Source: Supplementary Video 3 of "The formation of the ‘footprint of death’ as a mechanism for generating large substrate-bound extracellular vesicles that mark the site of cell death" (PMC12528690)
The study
The authors induce apoptosis in adherent cultured cells, image the membrane material that stays on the substrate (which they call FOOD, and the vesicles in it F-ApoEVs), and ask how it forms and what it does to other cells.

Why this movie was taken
It is part of the co-culture tests with phagocytes. Mouse embryonic fibroblasts (MEFs) on a glass-bottom slide were treated for 4 h with two BH3-mimetic drugs (10 µM S63845, 5 µM ABT-737) to induce apoptosis; washes and trypsin/EDTA were then used to remove the cell bodies and keep the attached material. Bone marrow-derived macrophages (BMDMs) were added. Blue/cyan: BMDMs, CellTrace Violet. Magenta: MEF-derived material, A5-PE (annexin A5, binds exposed phosphatidylserine). Single-panel 3D maximum intensity projection from lattice light sheet microscopy, in a tilted box. Imaged every 2 min; printed clock 0:00:00 to 2:08:00 (h:min:s). Scale bar 10 µm. Frames repeat in the file, so use the clock.

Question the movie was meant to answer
What, if anything, happens between the macrophages and the material left on the substrate over time?

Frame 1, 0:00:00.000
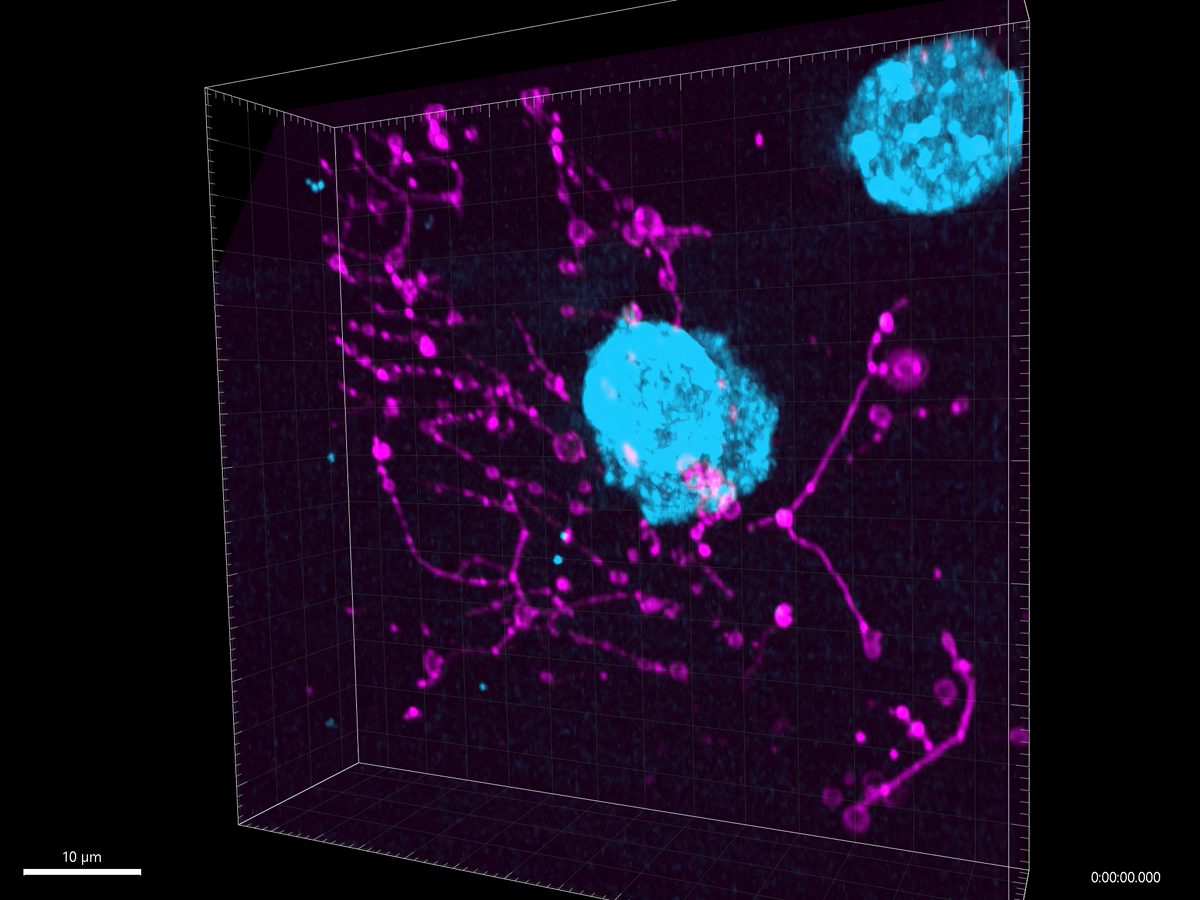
A dead fibroblast's attached remains are laid out as potential prey, and one macrophage is already in contact with them. S63845 blocks MCL-1 and ABT-737 blocks BCL-2, BCL-xL and BCL-w, freeing BAX/BAK to permeabilise mitochondria and activate caspases. In dying adherent cells generally, actomyosin contraction pulls the body inward while adhesions hold membrane to the substrate, and caspases activate scramblases that expose phosphatidylserine.

Here the A5-PE-positive residue forms branched, beaded strands, many roughly parallel, probably retraction fibres marking the former cell edge. Hollow rings of about 1–3 µm along them suggest membrane-bound vesicles, the F-ApoEVs, with annexin on their surface.

Macrophages normally read phosphatidylserine through receptors such as TIM-4 or through bridging molecules to MerTK, then wrap the target in actin-driven membrane and digest it. The test is whether they treat these cell-free remnants as edible; bound annexin could partly mask the signal.

The central macrophage, rounded and about 16 µm across, sits among the strands, with A5-positive vesicles clustered at one margin and a few spots over its body. This could be early uptake or simple attachment, since a projection cannot separate inside from above or below. The second macrophage, in the corner, lies away from the main strands, and most of the network remains unconsumed.

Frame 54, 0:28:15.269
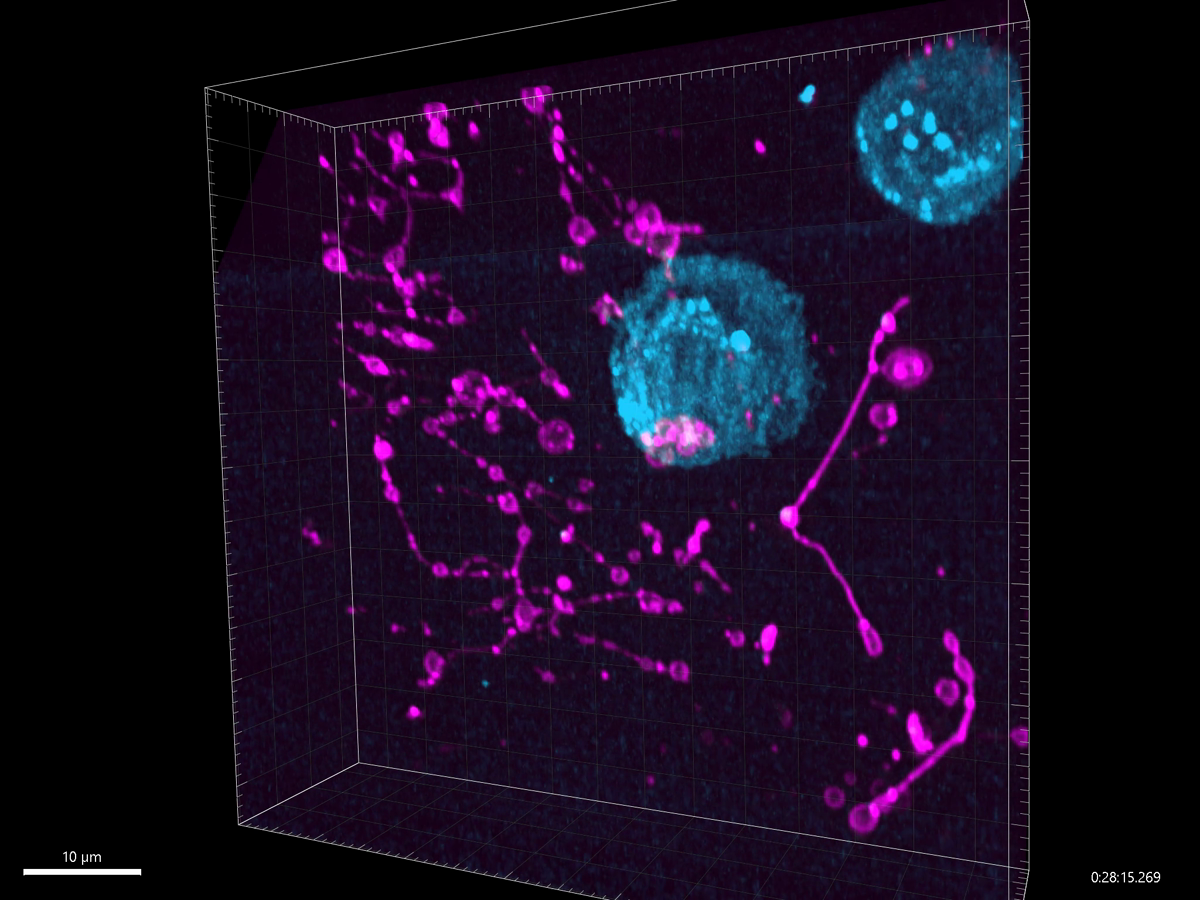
The central macrophage has taken firm hold of part of the residue and now carries it as it crawls, which favours capture, and probably engulfment, over passive contact. The A5-positive vesicle cluster first sits at its thin lower margin, then by about 14–23 min lies well within the cell outline, against the thicker body. When the cell shifts several micrometres toward the upper strands, mostly after 23 min, the cluster goes with it and ends up at the rear. Its rings are still resolvable, so little digestion is evident; a projection still cannot prove internalisation.

Such inward transport would fit retrograde actin flow followed by microtubule-based movement of phagosomes. Spreading and migration now bring the macrophage's edge onto the upper vesicle-bearing strand. Nearby strands have lost segments or been displaced, perhaps through pulling, while distant ones largely persist. The corner macrophage has little prey within reach and shows no comparable capture. CellTrace dims in both cells, most likely from bleaching.

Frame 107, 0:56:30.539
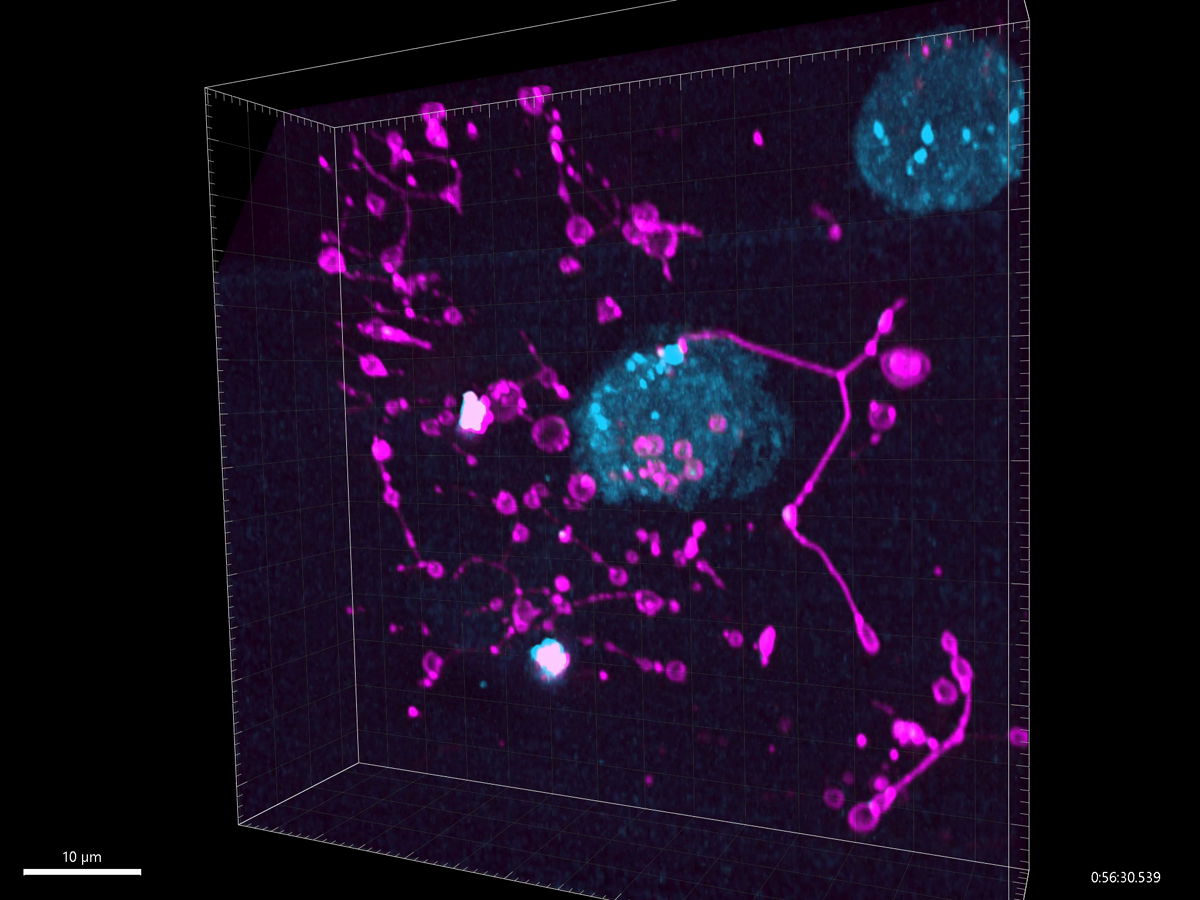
The central macrophage now tugs on a strand that it cannot fully take in, and loses the largest vesicle it had been carrying. By about 33–38 min it extends a broad lamella over the strand, then retracts, drawing an A5-positive tether off it by about 43 min. A large neighbouring vesicle is stretched out, yet is round and back in place by about 49 min, so it is elastic and still anchored. The tether bends as the cell turns back, suggesting slackened tension. Actomyosin pulling against substrate adhesion probably sets this contest. CellTrace-bright puncta, perhaps endolysosomes, gather where the tether meets the cell, with small A5-positive specks beside them.

The carried cluster loosens after 0:42. Its largest ring, about 2.5 µm wide at the rear edge, separates by 0:44, shuttles a little with the cell margin and is left outside the cell on the substrate by 0:54. It was therefore probably held at the surface or in an open cup. The smaller rings, about 1.5 µm, stay with the cell and disperse within it, which strengthens the case for internalisation, probably in separate phagosomes. So being carried does not by itself mean being engulfed.

Two compact bodies bright for both markers appear on the residue after 52 min, probably debris settling from the medium.

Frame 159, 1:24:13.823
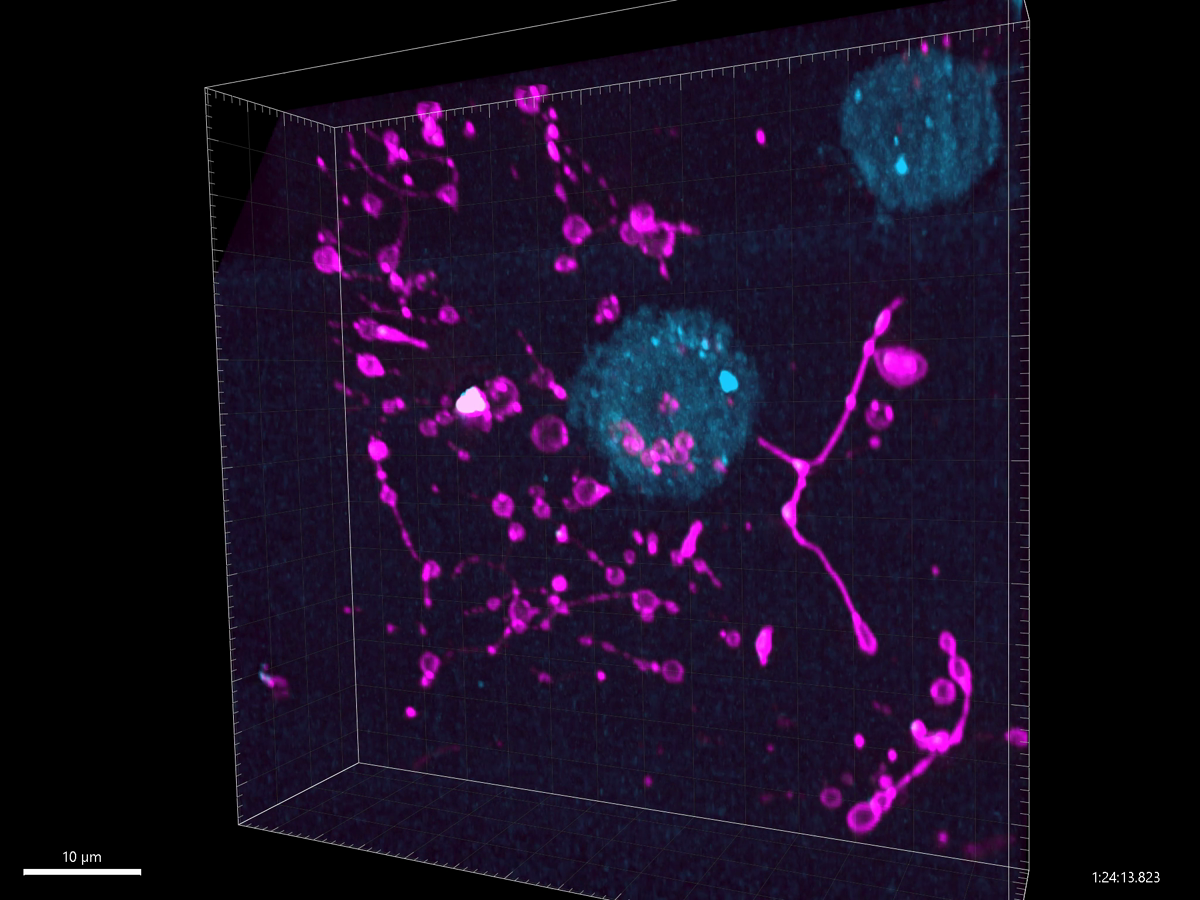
The macrophage loses most of the tethered strand in one snap, then pinches off only small pieces. The tether to the branch point, about 15 µm long at 0:58, is a bead-tipped stub of 5–6 µm by 1:00, within one imaging interval, which fits breakage and recoil better than gradual swallowing. When the cell backs off, the stub lengthens to nearly 8 µm while a gap shows between bead and visible cell margin, so a fine unlabelled process probably still pulls on it. Contact resumes by about 1:10. At 1:12 a short A5-positive rod lies severed at the cell margin, and by 1:18 two beads lie beside the largest CellTrace punctum. At 1:20 one small spot stays with the cell after the stub pulls away, so nibbling of small fragments is likely, although the amounts are minor.

Between 1:18 and 1:24 the branch point drops about 6 µm, lengthening one arm as the other shortens. This suggests a poorly anchored junction sliding under tension, as in fluid membrane tubes.

The carried rings persist inside the now rounder cell, with little loss of A5 signal. One solitary ring looks lobed by 1:24, a possible first sign of breakdown. One dual-positive body has gone and others drift through, supporting loose debris.

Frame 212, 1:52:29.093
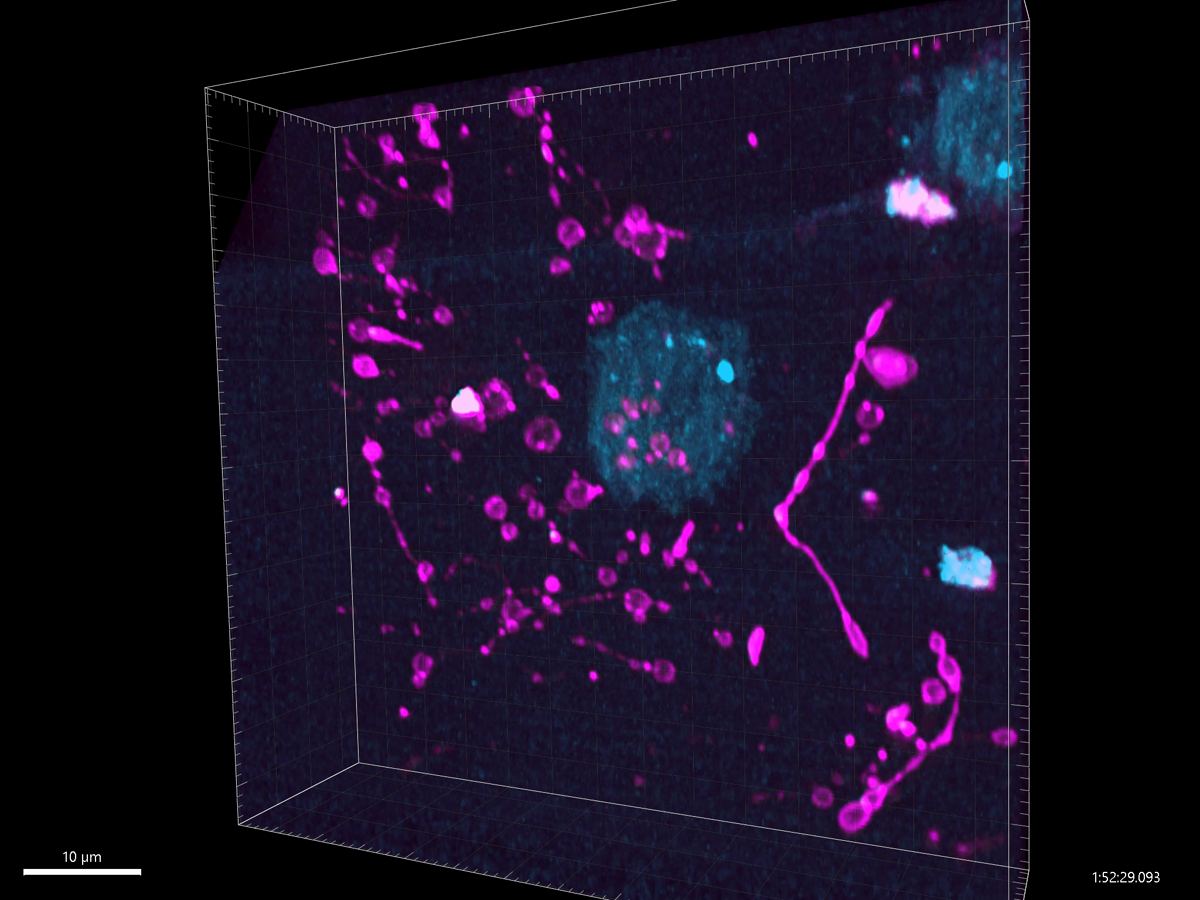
The tethered strand has escaped the macrophage, and the vesicles the cell did capture begin to lose A5 signal. Between 1:24 and 1:26 the remaining 4–5 µm stub disappears and its junction merges into a straighter strand. The bend below stays put, marking a real anchor. New swellings appear along the upper arm, and no new A5-positive piece of matching size appears in the cell, so the stub's membrane probably flowed back into the strand, as tension-driven membrane tubes do. A spot at the cell's strand-facing margin had already moved there from the captured group. The macrophage does not re-engage.

Its captured rings stay with the cell and spread apart by 1:52 as it becomes squarer. Their total A5 signal falls by about a third from its level near 1:20, while vesicles on the substrate stay nearly constant, and one solitary ring breaks into small pieces. Bleaching would affect both groups, so this suggests processing inside the macrophage, although annexin release, quenching or digestion could each cause it.

The other macrophage extends thin processes, leaves view by about 1:34 and returns from about 1:42. A dual-positive body is already in view by 1:38 and shifts about 9 µm to that cell's side by 1:46; carriage by it is possible but unproven. Its CellTrace points to macrophage origin. Most residue remains uneaten.

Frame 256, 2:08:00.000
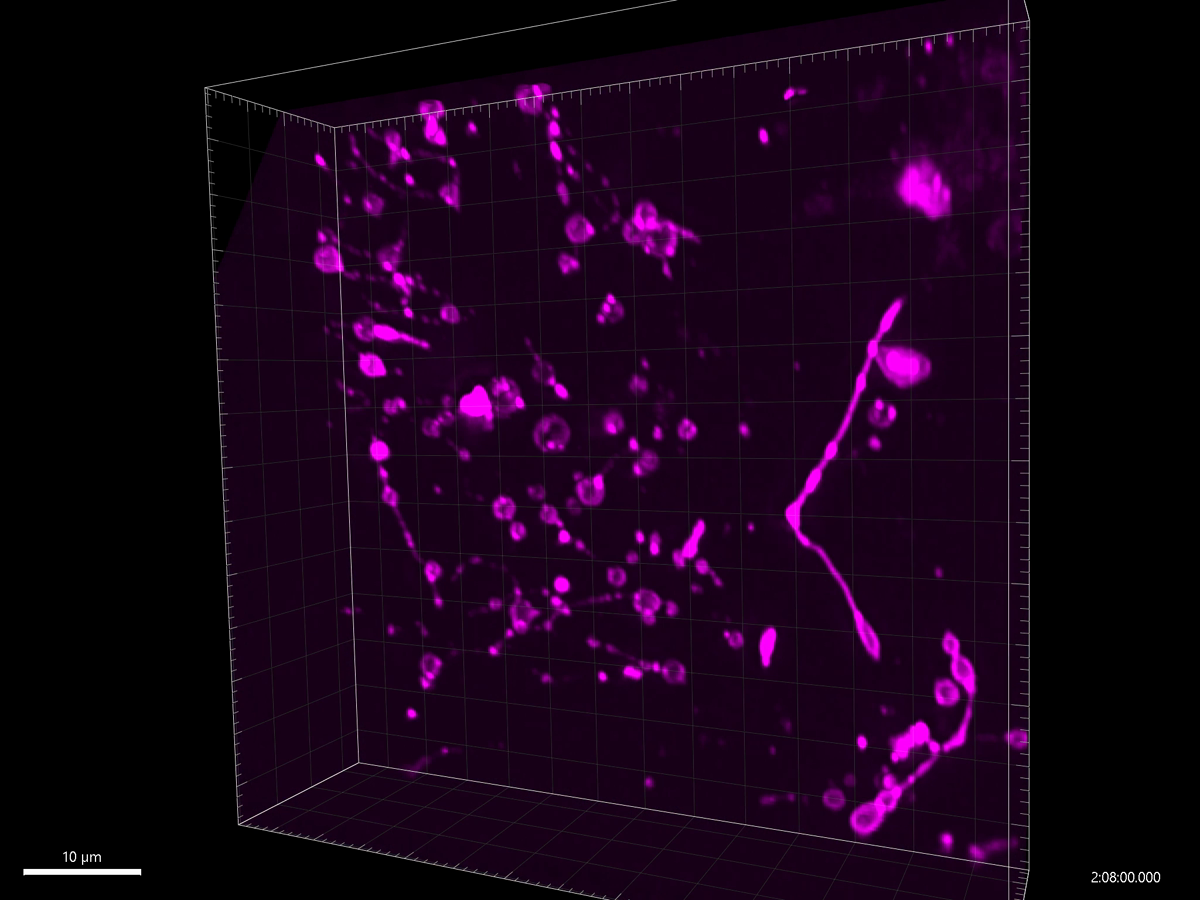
The macrophage has stopped foraging, and its captured vesicles are now fading and breaking up while the residue outside holds its signal. From 1:52 to 2:08 the cell stays roughly in place as its margin ruffles and rounds up. The A5-positive rings gather toward its lower side by about 1:56, then spread apart again, while rings on the substrate beside it keep their arrangement. This independent movement supports internalisation, probably in separate phagosomes moved along microtubules.

Between 2:00 and 2:06 one captured ring becomes incomplete, then fragments and disappears. By 2:08 the captured A5 signal is less than half its level at 1 h, against more than 90% for the residue away from the cell, so bleaching does not explain the loss. Early degradation would fit. So would annexin letting go, because its binding to phosphatidylserine needs calcium, or export of small pieces, so digestion is suggested but not proven. With CellTrace switched off at the end, several small rings remain where the cell sits; the macrophage has not left.

The escaped strand and most residue are unchanged, so uptake was selective and local. The loose dual-positive body near the strand is gone by 1:56. The one beside the corner macrophage stays, with a faint CellTrace process trailing from it.

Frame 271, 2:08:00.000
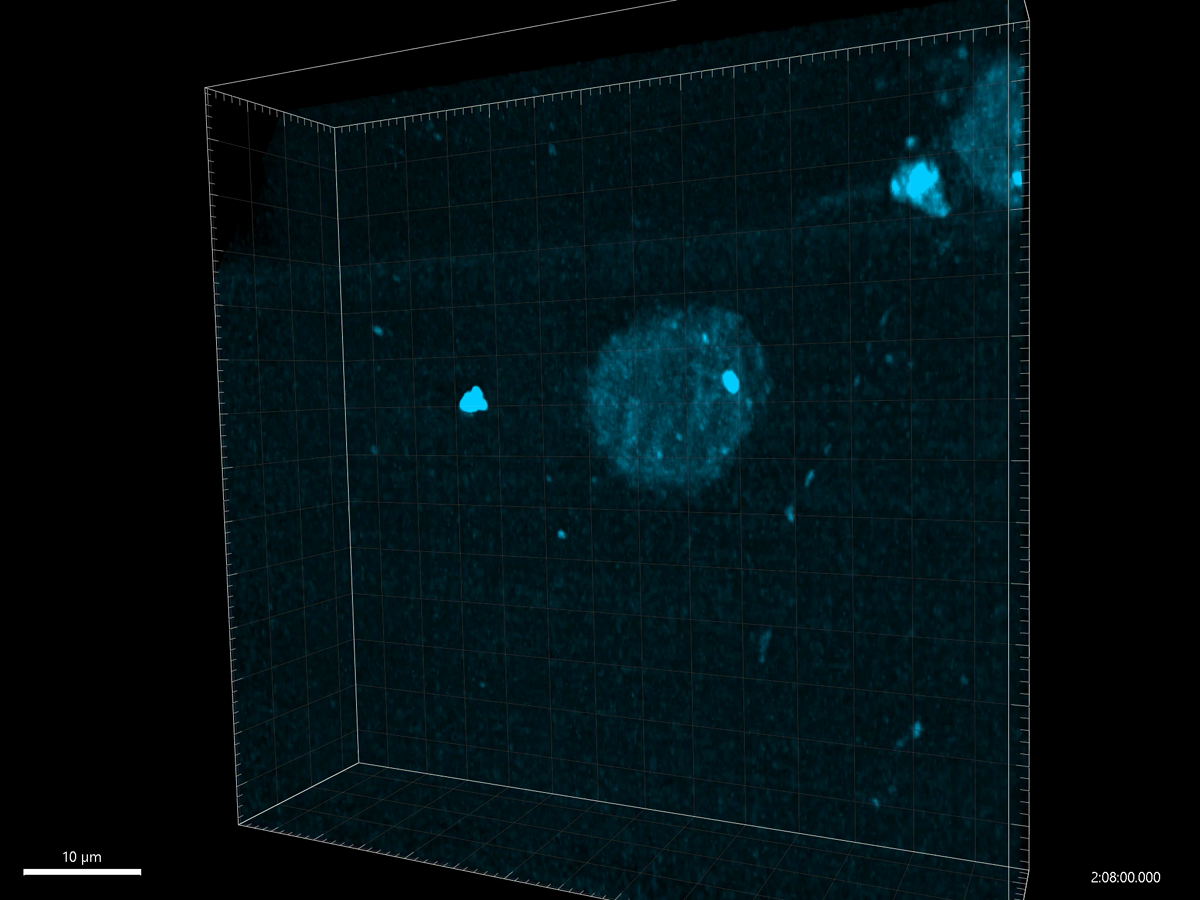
No time has passed: this is the 2:08 scene with A5-PE hidden and only CellTrace shown, so nothing moved or was eaten between the two frames. The macrophage is still in place, rounded and about 15 µm across, with several A5-positive rings within its outline.

Its largest CellTrace punctum, probably an endolysosome, has no matching A5-positive ring. The vesicles that are still labelled therefore show no sign of having fused with that compartment. Those whose A5 signal had already faded could have, because annexin lost there would leave no ring to see. The cell shows no clear CellTrace-free holes where the rings lie, but projection through its thickness would fill them in, so internalisation remains likely rather than proven.

Faint CellTrace spots also coincide with the strand's bend and swellings and with other very bright residue. They could be macrophage material left during tugging, but spots on distant residue make signal bleed-through at least as likely. The much brighter dual-positive bodies probably do carry the macrophage dye.

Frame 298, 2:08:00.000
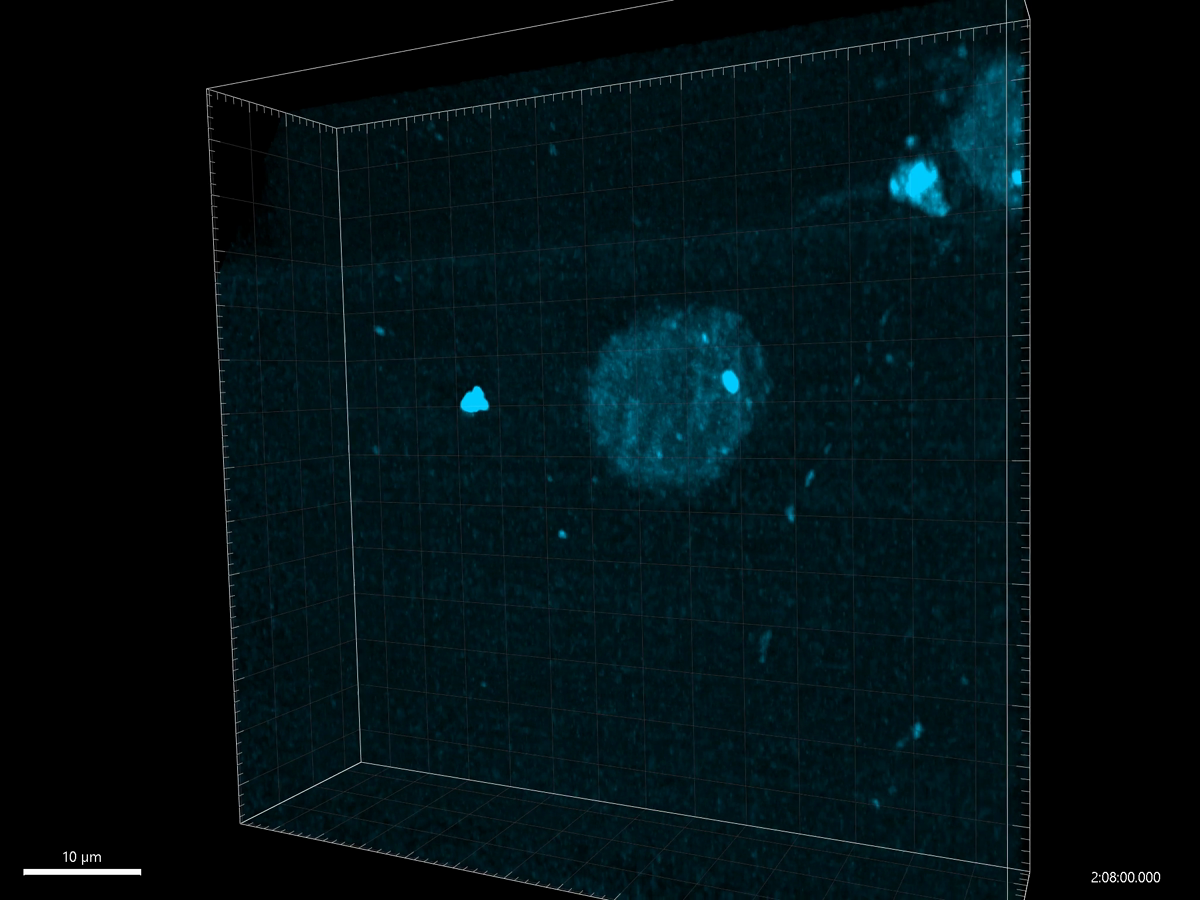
The system has not changed: the clock stays at 2:08 while the same CellTrace volume is tilted slightly and returned, so the small shifts are viewpoint, not crawling or organelle transport. The macrophage keeps its rounded outline, and its large punctum, probably an endolysosome, holds its place within it. The tilt is too small to show how deep the punctum lies, and with A5-PE hidden it adds nothing on whether the captured vesicles are inside.

One earlier reading needs softening: the faint process, about 8 µm long, extends from the bright body on the side away from the corner macrophage, so it does not show attachment to that cell. It could equally be a retraction fibre or a remnant of a dying macrophage.

The evidence therefore still supports selective capture and probable engulfment of a few F-ApoEVs, with digestion unproven.

